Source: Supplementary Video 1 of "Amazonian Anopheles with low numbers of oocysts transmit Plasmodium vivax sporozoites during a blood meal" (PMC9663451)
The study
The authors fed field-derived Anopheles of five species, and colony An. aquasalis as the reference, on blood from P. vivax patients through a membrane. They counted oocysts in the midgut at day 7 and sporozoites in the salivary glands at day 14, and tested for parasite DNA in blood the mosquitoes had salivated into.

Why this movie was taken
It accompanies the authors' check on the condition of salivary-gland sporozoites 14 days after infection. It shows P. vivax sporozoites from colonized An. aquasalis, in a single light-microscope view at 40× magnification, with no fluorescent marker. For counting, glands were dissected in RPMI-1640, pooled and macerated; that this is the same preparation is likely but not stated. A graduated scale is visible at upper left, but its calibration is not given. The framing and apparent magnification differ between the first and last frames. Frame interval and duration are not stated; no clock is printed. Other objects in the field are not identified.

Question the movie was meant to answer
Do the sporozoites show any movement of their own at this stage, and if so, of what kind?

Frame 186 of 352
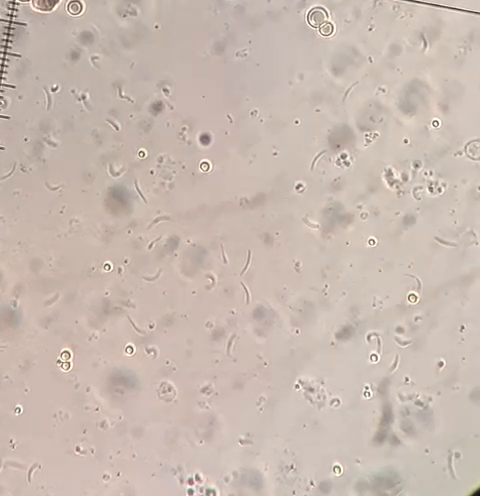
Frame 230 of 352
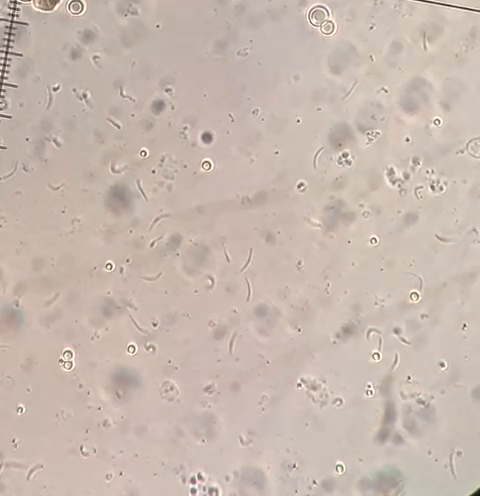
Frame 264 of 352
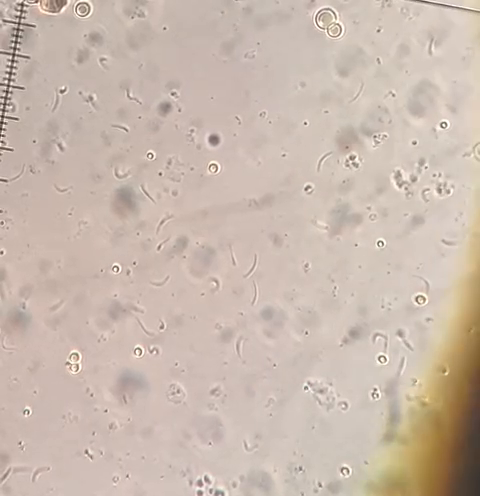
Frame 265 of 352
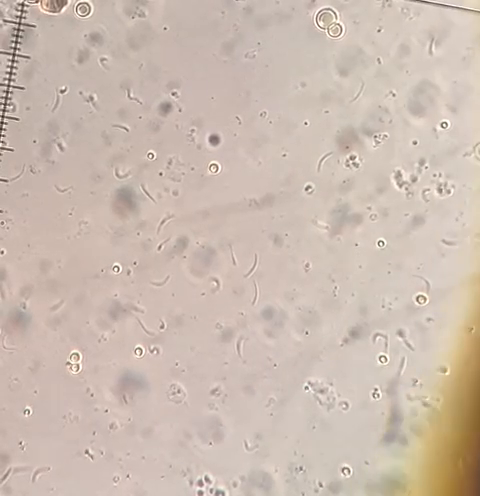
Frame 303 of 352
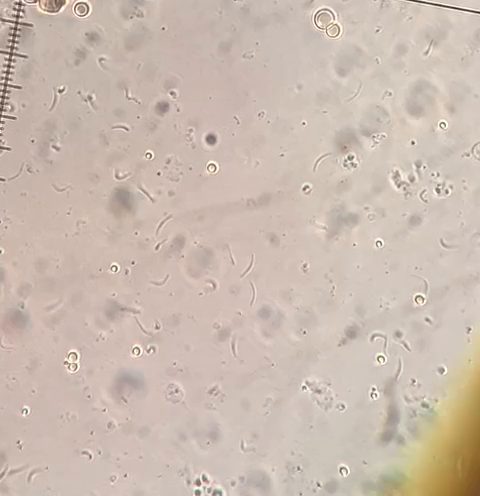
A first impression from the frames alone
The hook opens into a branched shape, with a short arc pivoting about its junction with the long limb. The frames show a tight hook up to about frame 201, an arc opening from 211 to 264, and a T- or Y-like form from about 281. The limb then appears to project past the junction. The long limb stays near its round body while the arc's far end swings and its near end stays at the limb. This is the closest thing to a held end in the movie, and it qualifies my summary's statement that no fixed end was found among the turning cells checked. The inference is two touching sporozoites joined by adhesion or chance contact, with the free one turned by thermal motion or by its own motor. One damaged cell unbending remains possible. In rodent malaria, waving sporozoites hold one end and swing the other, usually on the substrate rather than on a neighbour.

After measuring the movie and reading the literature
"Hook" is two drifting parasites briefly overlapping
In this one movie, what looks like a hooked malaria parasite unfolding around a joint is two separate bodies that lie apart at the start, overlap for a while and are apart again in the last five frames; whether they ever stuck together cannot be tested here.

The first reader saw a tight hook open into a branched figure and proposed two touching sporozoites, one turning about a held end. What could not be tested comes first: there is no stain, depth view, flow, inhibitor, scale or frame rate, so real contact, adhesion and the driving force remain open. This is one event in one movie.

The shape change is real. With all frames registered to the background, the hook, opening arc and T/Y form appear as described, while three of three round bodies stay almost still.

Two bodies are seen. In the early frames, before the stated window, a short curved cell caps a longer one, with a bright line between them in 68 of 70 usable frames. The same measure inside a lone crescent gives a continuous cell in four of four frames. At the end the bridge weakens and is at background in the last five of five frames; compression may affect the exact moment. One cell unbending is therefore very unlikely.

A lasting held end is not supported. The meeting place moves along both bodies. One fit made the near end quieter in 151-230, which favours a held end. Fixed-length refits did not, but were unstable at that stage, so those frames are unresolved. After 231 no fit shows a clearly quieter near end. A lone crescent also shows uneven ends by this measure. Short, weak sticking remains possible.

The cause of the motion is inferred. Arc drift and turning lie within the range of 11 other crescents (14 tried, three lost), with four of 11 moving more at the longest lag and seven less. Against a purely thermal account, the crescents share a small mean shift, the arc shifts further, and one crescent spreads faster than diffusion; flow or residual drift probably adds. A thermal-rod estimate matches only with assumed scale and frame rate. A small active part is not excluded.

The source paper says only, in general, that motility was seen and cites this movie; all five figures and both supplements were opened and none shows the event. The nearest paper opened, PMC8557484, lists waving on a substrate and floating as standard P. berghei patterns; a second separates attached from floating cells. Floating cells crossing or touching fit best. Nothing new is left beyond one example, and a caution that a hook or branch here can be two overlapping cells.

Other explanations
1) One bent or damaged cell unbending: about 2%. For: the hook looks smooth in 125-230. Against: background-level gap in 68 of 70 usable early frames and 5 of 5 last frames. No nuclear count possible.
2) Lasting held end on the neighbour (first reader's reading): about 4%. For: near end quieter in 151-230 in the free-length fit (0.87 vs 2.05 px). Against: not so in fixed-length refits or after 231; meeting place slides; cells part.
3) Transient weak sticking or steric trapping during about 125-230, as an added part of the best explanation: about 25%. Neither shown nor excluded; one free-length result for, one unstable refit against, and overlap hides the near tip.
4) Motor-driven waving of the arc: about 7%. For: a known sporozoite behaviour. Against: arc motion lies inside the range of 11 other crescents, though these are not proven dead or unattached.
5) Flow, focus or codec artefact alone: about 2%. Against: 3 of 3 round bodies stay still while arc and limb move relative to each other. Mean drift of crescents shows flow or drift may contribute.

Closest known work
Nearest: PMC8557484 (opened at passages), P. berghei sporozoites scored as gliding, patch gliding, waving, attached or floating; waving means one end attached to the substrate while the body moves. Same: crescents, some not gliding. Differs: here a neighbour rather than the substrate, no lasting held end, and the cells part.
PMC5438254 (opened): attached (including at one or both ends) versus floating, not attached to glass; the present cells best fit floating. Differs: P. berghei, glass-bottom assay.
PMC8546700 (opened): syringe-injected P. berghei sporozoites cluster in skin but did not agglutinate. Differs: tissue.
PMC6737248 (search opening only): cites antibody agglutination of sporozoites.
Left as new: only one P. vivax example of two crescents overlapping and parting; no new behaviour.

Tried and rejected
Free-length pivot result for 151-230: not kept as evidence either way after fixed-length refits disagreed and proved unstable. Limb-fraction contact numbers in 151-230: overlap hides the near tip. First early-frame filter: it excluded 81 of 89 frames because cells and ring triggered it; replaced by cell-free patches. Tracking failed for 3 of 14 crescents (N, I, L), including the hook's immediate neighbour N. Orientation of round bodies is meaningless. No other movie exists. Absolute speeds not given.

